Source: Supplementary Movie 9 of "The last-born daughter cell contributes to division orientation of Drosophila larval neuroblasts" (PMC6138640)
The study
Neuroblasts are the stem cells of the fly larval brain. They divide repeatedly and asymmetrically, each time producing a smaller daughter cell called a ganglion mother cell (GMC). The authors film living, cultured whole larval brains and use laser ablation and genetics to ask what positional information sets the axis of successive divisions.

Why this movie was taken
It is part of a descriptive survey of where membrane markers, actin regulators and adhesion molecules are found in neuroblasts and their daughters. It shows a neuroblast expressing Cindr::GFP, a fluorescent fusion made at endogenous levels; Cindr is an actin regulator. No ablation or RNAi is mentioned for this movie. Single greyscale panel; brighter means more Cindr::GFP. There is no separate membrane or DNA marker. Confocal imaging; the clock is hh:mm:ss and runs from 00:00:00 to 01:02:15. Scale bar 5 µm.

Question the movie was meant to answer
Where is Cindr::GFP found in the neuroblast and at its contacts with other cells, and does this distribution change over time?

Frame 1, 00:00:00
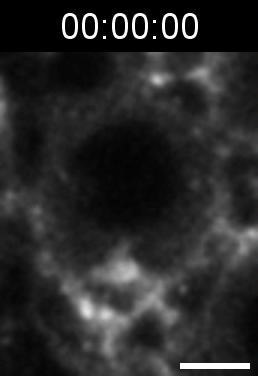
The large neuroblast, roughly 12 µm across, appears to be in interphase. A rounded region about 7-8 µm wide excludes Cindr::GFP and is most likely the intact nucleus, surrounded by faintly labelled, grainy cytoplasm. Along one side sit much smaller cells with dark centres, probably its recent GMCs and older progeny, though without a membrane or lineage marker that identity rests on size and position.

Neuroblasts normally polarise in mitosis, align the spindle with that polarity and bud off a small GMC at the basal side. Successive daughters tend to emerge near one another, so the contact with earlier daughters could carry positional information into the next cycle. Cindr, the fly CD2AP/CIN85 relative, is an adaptor linking membrane proteins to actin regulators, and in other fly cells it binds Anillin and associates with cytokinetic structures.

Here Cindr is already uneven: it is weak around most of the neuroblast cortex but concentrated in a broad patch where the neuroblast meets the nearest small cell, with a faint tapering extension toward the nucleus. It also marks contacts and bright spots among the small cells. The patch may reflect an actin-rich contact or remains of the last cytokinesis; the movie will test whether it persists.

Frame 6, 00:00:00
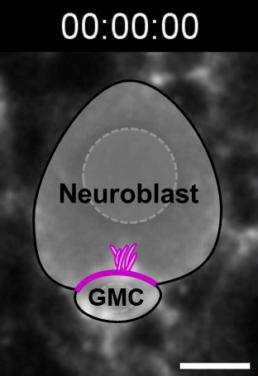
No time passes here: the clock stays at 00:00:00 and the authors have drawn their interpretation over the same cells, so nothing in the neuroblast has changed. Their labels identify the small cell beside the Cindr patch as a GMC and the Cindr-poor region as the nucleus, about 7 µm across. Their outline makes the neuroblast roughly 13 by 15 µm, slightly larger than I estimated.

The drawing splits the patch into two Cindr pools: a curved band along the whole neuroblast–GMC interface, bowed toward the neuroblast, and a tuft of fine, finger-like structures reaching about 2 µm from mid-interface toward the nucleus. The authors describe the tuft as plasma membrane extensions that originate from the interface. Their membrane-marker movie of another neuroblast supports this: convoluted membrane of similar size bulges from the last-born GMC contact into the neuroblast. Here the tuft matches the faint tapering extension seen earlier, although individual fingers are not resolved in that frame. Cindr alone does not mark membrane, or show which cell contributes the signal.

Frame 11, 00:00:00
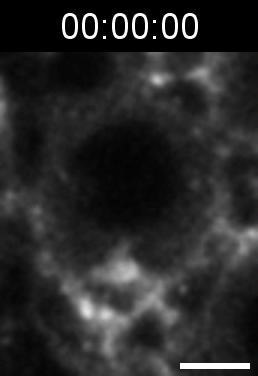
The neuroblast has not changed, since the clock is still at 00:00:00 and only the authors' drawing has been removed. It remains in apparent interphase, with Cindr::GFP excluded from its nucleus.

The bare signal refines the drawn interpretation. Cindr is not an even band along the GMC interface: it concentrates in a central patch about 3-4 µm wide and fades toward the edges of the contact. A single blurred taper points from it toward the nucleus, so the separate fingers remain the authors' interpretation at this resolution. Much of the patch lies on the neuroblast side of the drawn boundary, which hints at a pool in neuroblast folds or cortex, but a tilted interface could look the same.

The strongest spots lie on the GMC's far side, where it meets other small cells. Cindr enrichment is therefore not unique to the neuroblast–GMC contact, and may mark actin-rich contacts or old division sites throughout the lineage.

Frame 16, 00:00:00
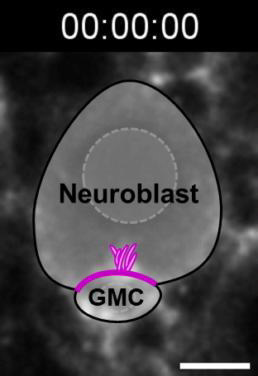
The neuroblast has not changed: the clock still reads 00:00:00 and the authors' drawing has simply returned over the same cells, so this says nothing yet about whether Cindr::GFP persists or moves.

The drawing does help place the pools. The outlined GMC is about 6 µm wide but only 3-4 µm deep, as if flattened between the neuroblast and older cells. The two brightest Cindr spots seen in the bare signal fall just inside or on its outer edge, so they could belong to the GMC's own cortex as well as to its neighbours; the authors highlight only the neuroblast-facing pool. The drawn tuft ends roughly 1.5 µm short of the nuclear outline, so in this plane it is depicted as rooted at the GMC contact without reaching the nucleus, as expected of membrane extensions that start from that interface.

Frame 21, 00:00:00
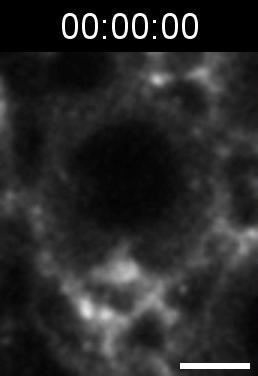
The neuroblast has not changed: the clock still reads 00:00:00 and only the authors' drawing has been lifted, so persistence or movement of Cindr::GFP remains untested.

The bare signal adds one detail about the resting state. Cindr fades gradually into the nuclear region with no bright rim around it, so in this plane the protein is not noticeably enriched at the nuclear envelope. The taper from the GMC contact fades out about 1 µm short of the darkest zone, a slightly smaller gap than the drawing implied, though the blurred edges make that difference uncertain. Cindr therefore still looks anchored at the GMC contact, with no visible link to the nucleus. This would fit cortical actin or folded membrane at that interface, but a single time point cannot tell a stable contact structure from a fading remnant of the last division.

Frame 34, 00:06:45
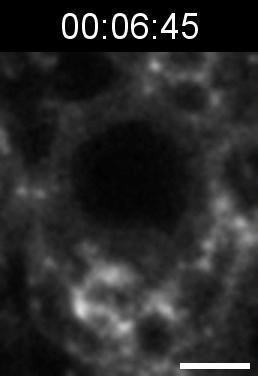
The neuroblast stays in interphase, with Cindr::GFP still excluded from an intact, roughly 8 µm nucleus, and it keeps its Cindr pool at the GMC contact while that pool changes shape within minutes. The single taper has faded by 01:30, but short projections toward the nucleus re-form between 02:15 and 04:30 at different points along the contact. The pool flattens into a dimmer band along the interface by 05:15 and is a compact patch again at 06:45, with a fainter spot beside it on the neuroblast side.

The location is therefore steadier than the structure, so the taper was not a fixed bundle. Membrane extensions that form and retract would behave this way; in the authors' membrane-marker movie of another neuroblast, the ragged extensions at this contact also change shape between time points. The neighbouring small cells' outlines change too, so some of the apparent remodelling could come from tissue drifting through the optical plane. Almost seven minutes of persistence is still too short to exclude a slowly clearing remnant of cytokinesis.

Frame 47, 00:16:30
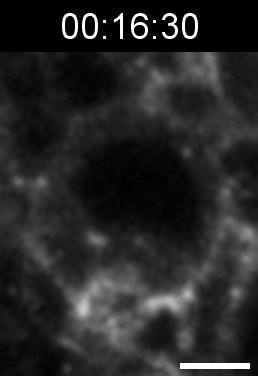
The neuroblast is still in interphase, with Cindr::GFP excluded from its nucleus, and it continues to remodel the side facing its presumed daughters. Small knobs and detached spots rise from the GMC interface from 07:30 and are less distinct by 12:00. From 10:30 the nucleus flattens on that side, to about 9.5 by 6.5 µm, before any spot lies near it. At 12:45 a short row of Cindr spots appears about 3 µm inside the interface, close to the nucleus. The spots shift between time points, and one clear spot remains at 16:30.

Two or more spots at once are too many for a single basal-side centrosome, so some are probably tips of membrane extensions; in the authors' membrane-marker movie, extensions show as isolated spots in neighbouring planes. One could still be the inactive centrosome, which wanders through neuroblast cytoplasm in interphase (PMC7433902). Vesicles are also possible, but nothing here shows them pinching off.

The interface band dims by 16:30, while Cindr where the neuroblast meets a second small cell sharpens from a broad patch into an arc about 3.5 µm long. Enrichment therefore spans at least two contacts, more consistent with actin-rich adhesion than with a single cytokinesis remnant, although focal drift may contribute to the contrast.

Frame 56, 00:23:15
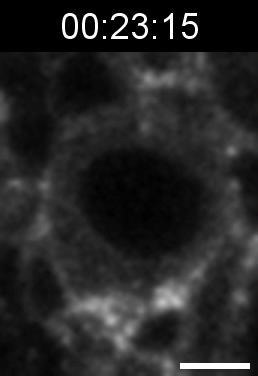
The neuroblast remains in interphase with an intact nucleus that rounds up again, and its Cindr pool persists on the daughter side while its fine structure keeps changing. Internal spots on that side come and go: two are clear at 18:00, one at 18:45 and 20:15, two beside the nucleus at 21:45, and only faint ones by 23:15. At least one of the paired spots must be something other than the basal-side centrosome, most likely the tip of a membrane extension.

A separate Cindr spot is visible from 18:00 on the opposite side of the nucleus, and it keeps its place near the apical cortex. The authors list centrosomes among Cindr::GFP's sites, and in other larval neuroblasts one active centrosome stays tethered at the apical cortex through interphase (PMC7433902), so this is probably that centrosome.

Cindr bows into the neuroblast over the GMC until about 19:30, then becomes patchier and flatter. The GMC's dark centre also fades and is lost by 23:15, so the GMC is probably leaving the plane or being compressed. At the second small cell, the sharp arc lasts until about 21:00, then broadens into a 2-2.5 µm clump on the neuroblast side.

A small cell on the opposite side shows strong Cindr mainly along its outer edge, so touching a small cell is not sufficient for enrichment.

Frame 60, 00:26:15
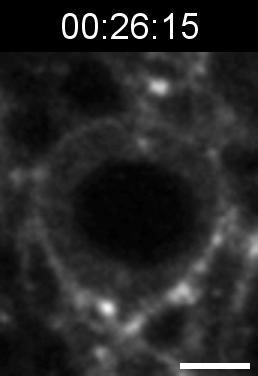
The neuroblast keeps an intact, rounded nucleus that excludes Cindr::GFP, but it is probably approaching mitosis, as its daughter-facing Cindr pools become more compact. Where the labelled GMC had lain, Cindr forms a dome about 2 µm deep in the neuroblast at 24:00. By 24:45 it has thinned into patches along the boundary, and at 26:15 one intense spot about 1 µm wide dominates. At the second small cell, the clump collapses within 45 seconds into a narrow band with brighter ends, which persists. Membrane extensions flattening while actin-rich foci remain would look like this; in other larval neuroblasts, actin-driven membrane movements in prophase deform contacts with progeny (PMC8174105). A shift in optical plane could also contribute, since the GMC's own outline is no longer visible. A similar focus forms on the small cell opposite, so condensation is not specific to daughter contacts.

The apical Cindr spot persists about 1 µm from the nucleus and follows it as the nucleus shifts slightly toward the daughters. A weaker spot lies on the daughter side of the nucleus from about 24:45. Two spots on opposite sides match the apical and basal centrosomes, sites where the authors report Cindr::GFP, although no centrosome marker is present here.

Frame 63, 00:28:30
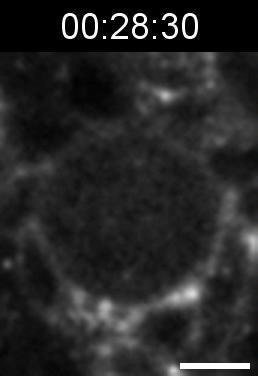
The neuroblast enters mitosis: its nuclear envelope becomes permeable, and Cindr::GFP floods the former nuclear space. The nucleus is still clearly dark at 27:00, its edge is softer and its interior slightly brighter at 27:45, and by 28:30 it blends almost completely with the cytoplasm. That speed fits nuclear envelope breakdown and simple mixing, so the cell was probably already in prophase just before.

Both presumed centrosome spots persist on opposite sides of the nucleus at 27:00 and 27:45, about 9-10 µm apart. At 28:30 they are fainter against the mixed cytoplasm and about 8 µm apart, with their axis pointing roughly toward the daughter contacts. In other larval neuroblasts the wandering centrosome matures near the basal cortex in prophase, opposite the apical one (PMC7433902), which is the arrangement seen here.

The neuroblast's pointed daughter-facing side also smooths into a rounder curve, probably mitotic rounding. Cindr nevertheless stays enriched there, in patches where the labelled GMC had lain and a bright streak along the second small cell, so this pool outlasts interphase and survives mitotic entry.

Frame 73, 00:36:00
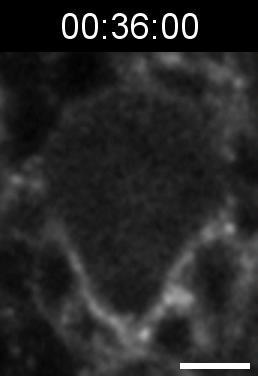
The neuroblast stays round for about six minutes after nuclear envelope breakdown, then elongates abruptly, most likely as it enters anaphase. Its daughter-facing side begins to taper at 34:30 and by 36:00 forms a wedge pushed in beside the second small cell, where the labelled GMC had lain, while the opposite side bulges outward. The cell lengthens from about 13 to 17 µm, with most of the change in the last couple of minutes. The next daughter is therefore probably going to form at the Cindr-rich contacts, although no cleavage furrow or Cindr ring is clear yet.

Cindr::GFP stays on this side but spreads out: the patches become a thin line along the stretched flank, perhaps because membrane folds are pulled flat. Compact signal remains at the wedge tip and in a clump where the neuroblast meets two small cells, as expected of actin-rich junctions.

The presumed centrosome spots move from about 8 to 10 µm apart by 29:15, as spindle poles would when a spindle forms. A faint spot stays about 1 µm inside the apical cortex until 33:00, while the basal one can no longer be separated from the bright daughter-facing cortex.

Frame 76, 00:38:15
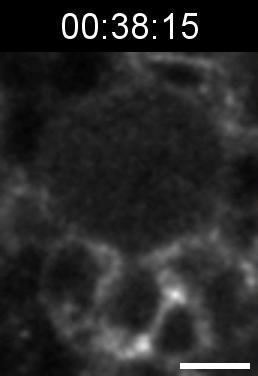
The neuroblast enters cytokinesis and nearly pinches off a new, smaller daughter, which confirms that the earlier elongation was anaphase. The wedge has no clear furrow at 36:00. Its flanks then draw inward until they lie about 5 µm apart at 36:45, 3.5 µm at 37:30 and 3 µm at 38:15, leaving an opening of only about 1.5 µm, as expected of an actomyosin ring. The daughter, about 4 by 5 µm beside a neuroblast still about 12 µm across, lies between the second small cell and an older neighbour that already flanked the neuroblast before mitosis. The labelled GMC cannot be followed to this point, but the new daughter's centre falls within about 1 µm of where it lay at the start. The new daughter thus forms at the Cindr-rich contacts and near its predecessor's place in this plane, a spatial match that does not show Cindr guides the division.

Cindr::GFP lines the ingressing flanks, but the furrow tips are no brighter than the rest, so no strongly enriched ring appears in this plane despite Cindr's known Anillin binding. The strongest signal is where the daughter meets older cells: the former clump tightens into a bright spot, and another persists at the daughter's far end. The neighbours round into the furrow, probably staying attached as it closes.

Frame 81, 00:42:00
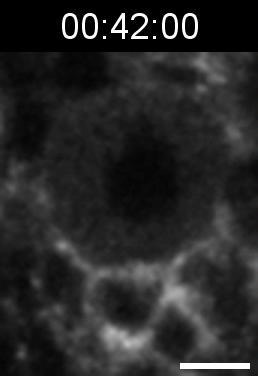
The neuroblast closes off its daughter, now a new GMC, and both cells return toward interphase. The furrow flanks almost touch at 39:00, and a small Cindr::GFP spot fills the remaining gap at 39:45. That spot could mark the midbody, but it soon merges with other patches. By 40:30 Cindr spans the closing site, and the pinched neck then opens out into a flat contact about 5 µm wide by 42:00, as expected when a constricted ring relaxes and the sisters adhere. Confocal resolution cannot show whether abscission is complete.

A new Cindr-rich neuroblast–GMC interface is therefore built within minutes of cytokinesis. This supports a division origin for the pool seen at the start, while its long interphase persistence suggests that it is later maintained. The older neighbours now flank the new GMC, and Cindr at its far end spreads from a spot into a band.

In the neuroblast, Cindr exclusion reappears faintly at 39:00 and reaches about 5 by 6 µm, consistent with nuclear envelope reassembly and nuclear swelling.

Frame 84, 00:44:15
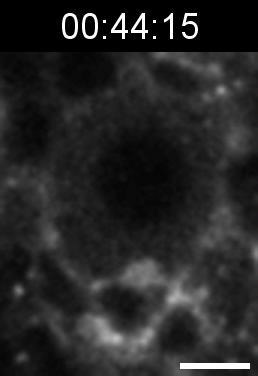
The new neuroblast–GMC contact reorganises its Cindr within about two minutes, as an almost continuous band along the interface gathers into one patch bulging into the neuroblast. At 42:45 the patch is about 2 µm wide and appears as two stacked spots across the interface. It becomes a rounded knob by 43:30, then a broader dome about 3 µm wide by 44:15, while the rest of the contact is left as a thin line. This recreates the broad patch and inward bulge seen at the earlier GMC contact, strengthening the case that each division builds such a pool. Actin-supported membrane folding is a likely cause, perhaps near the closed cytokinesis site, but Cindr alone cannot show which cell is pushing.

Cindr at the GMC's far end stays strong, so both ends remain enriched. The neuroblast's Cindr-free nucleus expands to roughly 6–7 µm, consistent with chromatin decondensation and nuclear import as interphase resumes.

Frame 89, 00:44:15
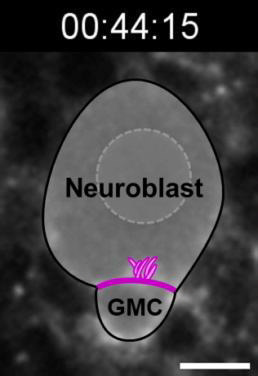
The neuroblast and its new GMC have not changed: the clock still reads 00:44:15, and only the authors' drawing has been added. It does identify the newborn daughter as the GMC and gives its contact the same two Cindr pools as the earlier one, a band bowed into the neuroblast and a central tuft of fingers. The authors thus also seem to read this as a structure rebuilt after division.

The drawn tuft, about 2 µm wide and 1.6 µm tall, coincides with the dome in the bare signal, most of which lies on the neuroblast side of the boundary. That favours folds or protrusions extending into the neuroblast, although separate fingers are not resolved and either cell could supply the Cindr. The tuft ends over 2 µm short of the 7 µm nucleus.

The bright corner and far-end signals lie on or just outside the GMC outline, so they may partly belong to older neighbours.

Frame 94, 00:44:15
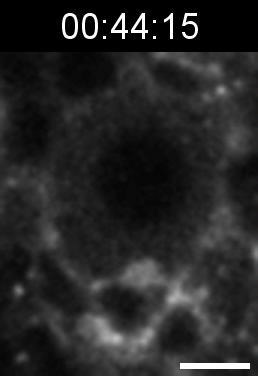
The neuroblast and new GMC have not changed: the clock still reads 00:44:15 and only the authors' drawing has been lifted, so whether the rebuilt contact lasts is still untested.

The bare signal shows the GMC also has a Cindr-poor centre, about 3 µm across, which is most likely its own re-formed nucleus and leaves only a thin shell of cytoplasm. The Cindr dome sits on the neuroblast side of this region as one smooth mass about 3 µm wide, broader than the drawn tuft and with no separate fingers. Closely packed membrane folds blurred together could look like this, as could a dense actin-rich cortex.

The dome is dimmer than Cindr at the GMC's far end and at the corner where it meets an older neighbour. As at the start of the movie, the strongest enrichment is therefore not at the neuroblast–GMC contact itself; what sets that contact apart is its inward bulge.

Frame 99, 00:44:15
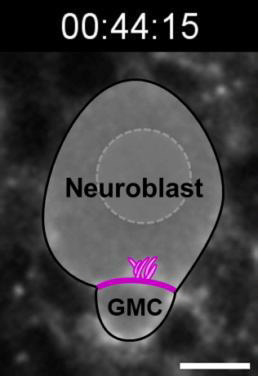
The neuroblast and its new GMC have not changed: the clock still reads 00:44:15 and the authors' drawing has simply returned, so whether the rebuilt Cindr::GFP pool lasts remains untested.

The drawing does show how unequal the division was. The neuroblast is outlined at about 13 by 15 µm and the GMC at about 5.5 by 4 µm, roughly an eightfold difference in cross-section in this plane. The two cells share a contact spanning nearly the GMC's full width, so the narrow cytokinetic neck has become a broad adhesive interface.

The authors now mark Cindr only at the newest GMC's contact and leave the older neighbours undrawn. The bare signal partly supports that emphasis: the neuroblast's flanks beside older cells carry only weak, diffuse patches, while the inward dome sits over the newborn. The main neuroblast-side pool may therefore shift to the latest daughter, but one division in one plane cannot establish this.

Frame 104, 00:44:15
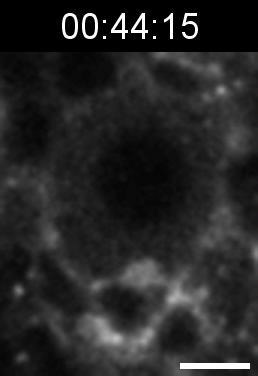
The neuroblast and its new GMC have not changed: the clock still reads 00:44:15 and only the authors' drawing has been lifted, so the durability of the rebuilt contact remains untested.

The bare signal shows that Cindr::GFP is organised in three parts along this contact: the central dome, reaching about 2 µm into the neuroblast, and a spot at each edge where older neighbours meet the two sisters. One edge spot is much brighter than the other. The edge spots are probably actin-rich junctions shared by three cells, whereas the dome belongs to the neuroblast–GMC interface itself, so the two pools may have different origins. The authors' even band does not convey this difference.

The dome stops more than 2 µm short of the neuroblast's soft-edged nucleus, and the cortex opposite the GMC stays weak. The Cindr-rich side therefore still faces the newest daughter early in the next cycle.

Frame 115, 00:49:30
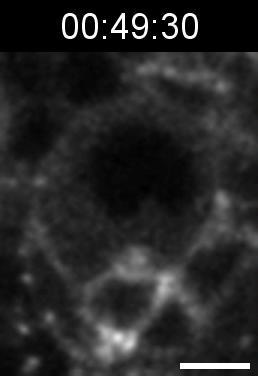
The neuroblast continues into interphase and keeps the rebuilt Cindr::GFP pool at its new GMC contact while reshaping it, so the test left open earlier is passed for these five minutes. The pool becomes a rounded knob at 45:00, a taller knob that also dips toward the GMC at 46:30, a blunt triangle at 48:00, and by 49:30 a small peak above a band along the interface. A steady site with changing shape matches the earlier GMC contact, again favouring actin-supported folds that turn over, though focal drift may alter their outline.

An older neighbour becomes clearly outlined against the neuroblast's flank, with Cindr there as a line rather than a dome. This supports an inward bulge particular to the newest contact. Cindr at the GMC's far end gathers into the brightest clump, and the corner junction stays strong.

The neuroblast's nucleus widens to about 8 µm, consistent with continued nuclear import. By 49:30 a shallow notch in it faces the GMC; its cause is unclear.

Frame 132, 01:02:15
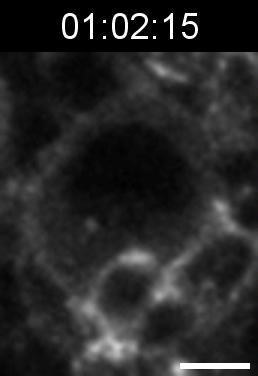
The neuroblast remains in interphase and keeps Cindr::GFP at its newest GMC contact about 22 minutes after the furrow closed, which makes a fading cytokinesis remnant less likely than a maintained contact. The inward projection is much less stable: it swells into a triangle about 2 µm tall at 51:45, narrows to a leaning peak at 54:00, and sinks to a low bump by 57:45. By 60:00 Cindr forms a smooth arc over the GMC, which then concentrates into a cap about 2.5 µm wide by 01:02:15.

As the projection flattens, several faint Cindr spots appear inside the neuroblast at 60:00, with one near the nucleus at the end. Similar spots followed knobs at the earlier contact. Most are probably tips of membrane extensions passing through the plane, and one could be the wandering centrosome; shed vesicles are possible, but no detachment is visible.

The GMC becomes nearly round, and junctions at its corner and far end stay bright. The neuroblast's nucleus widens to about 9 µm, and by 54:00 its notch has given way to a flattened edge facing the GMC, so it was transient.

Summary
The neuroblast completes one asymmetric division, producing a smaller GMC on the side where Cindr::GFP is already enriched at contacts with presumed earlier daughters. Until about 27:00 its nucleus excludes Cindr. The pool at the earlier GMC contact persists but changes within minutes from taper to patch, knobs and band, probably as plasma membrane extensions form and retract. That GMC's outline is lost from the plane by about 24:00, as the neuroblast nears mitosis and the inward pool flattens. Cindr spots on opposite sides of the nucleus, probably centrosomes, are clear from 24:45, and nuclear envelope breakdown by 28:30 lets Cindr mix into the nuclear space. The neuroblast elongates from 34:30 to 36:00 and wedges in beside older neighbours, while Cindr thins along its stretched flanks. A furrow is clear at 36:45 and appears closed by 39:45–40:30, although abscission is not resolved. The new daughter lies within about 1 µm of where the labelled GMC first lay. The narrow neck then opens into a broad contact. Cindr spans it by 42:00 and gathers into an inward dome by 44:15. As the nucleus re-forms and enlarges, this pool is remodelled into knobs, peaks and finally a compact cap at 01:02:15. Daughter contacts thus appear to be renewed by division and maintained in interphase.

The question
The movie answers this partly: location clearly, fine structure and ownership not. Cindr::GFP is faint in neuroblast cytoplasm and weak over most of the cortex, but enriched at the GMC contact, often bulging inward (00:00:00, 06:45). It also marks other small-cell contacts and junctions, sometimes more strongly, and probably the centrosomes, as one spot near the apical cortex from 18:00 and a second on the daughter side from 24:45. Its distribution does change: fine structure shifts within minutes, spreads along the flanks at 36:00, and a new pool forms at the newborn GMC contact (40:30–44:15) and lasts to 01:02:15. The authors draw finger-like plasma membrane extensions (44:15), and their membrane-marker movie of another neuroblast shows convoluted membrane at the same contact, but individual fingers are not resolved here. Without a membrane marker, neuroblast and GMC signal cannot be separated. One division cannot show that Cindr orients division.

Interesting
First, the inward Cindr projections repeatedly form and flatten, and internal spots sometimes follow (12:45–21:45, 60:00). Most spots are probably tips of membrane extensions crossing the plane, and one may be the inactive centrosome, which wanders through the neuroblast in interphase (PMC7433902). The remodelling is fairly certain; shedding of vesicles is speculative. Fast volumetric imaging with membrane, centriole and endocytic markers, followed by acute actin or dynamin inhibition, would separate these.

Second, the furrow tips show no strong Cindr enrichment (36:45–38:15), although Cindr binds Anillin in other fly cells. Cindr may act mainly after constriction, building the sister contact. Confidence is moderate in this plane and low overall. Co-imaging myosin and Anillin in three dimensions, then depleting Cindr, would test this.

Third, the new GMC is nearly round at 40:30, flattens as the neck opens (length about 1.6 times depth at 44:15), then is rounder from about 48:45. Changing tension or adhesion could cause this. Confidence is low to moderate, since the plane may have shifted. Volumetric membrane imaging and laser cuts at the interface would help.

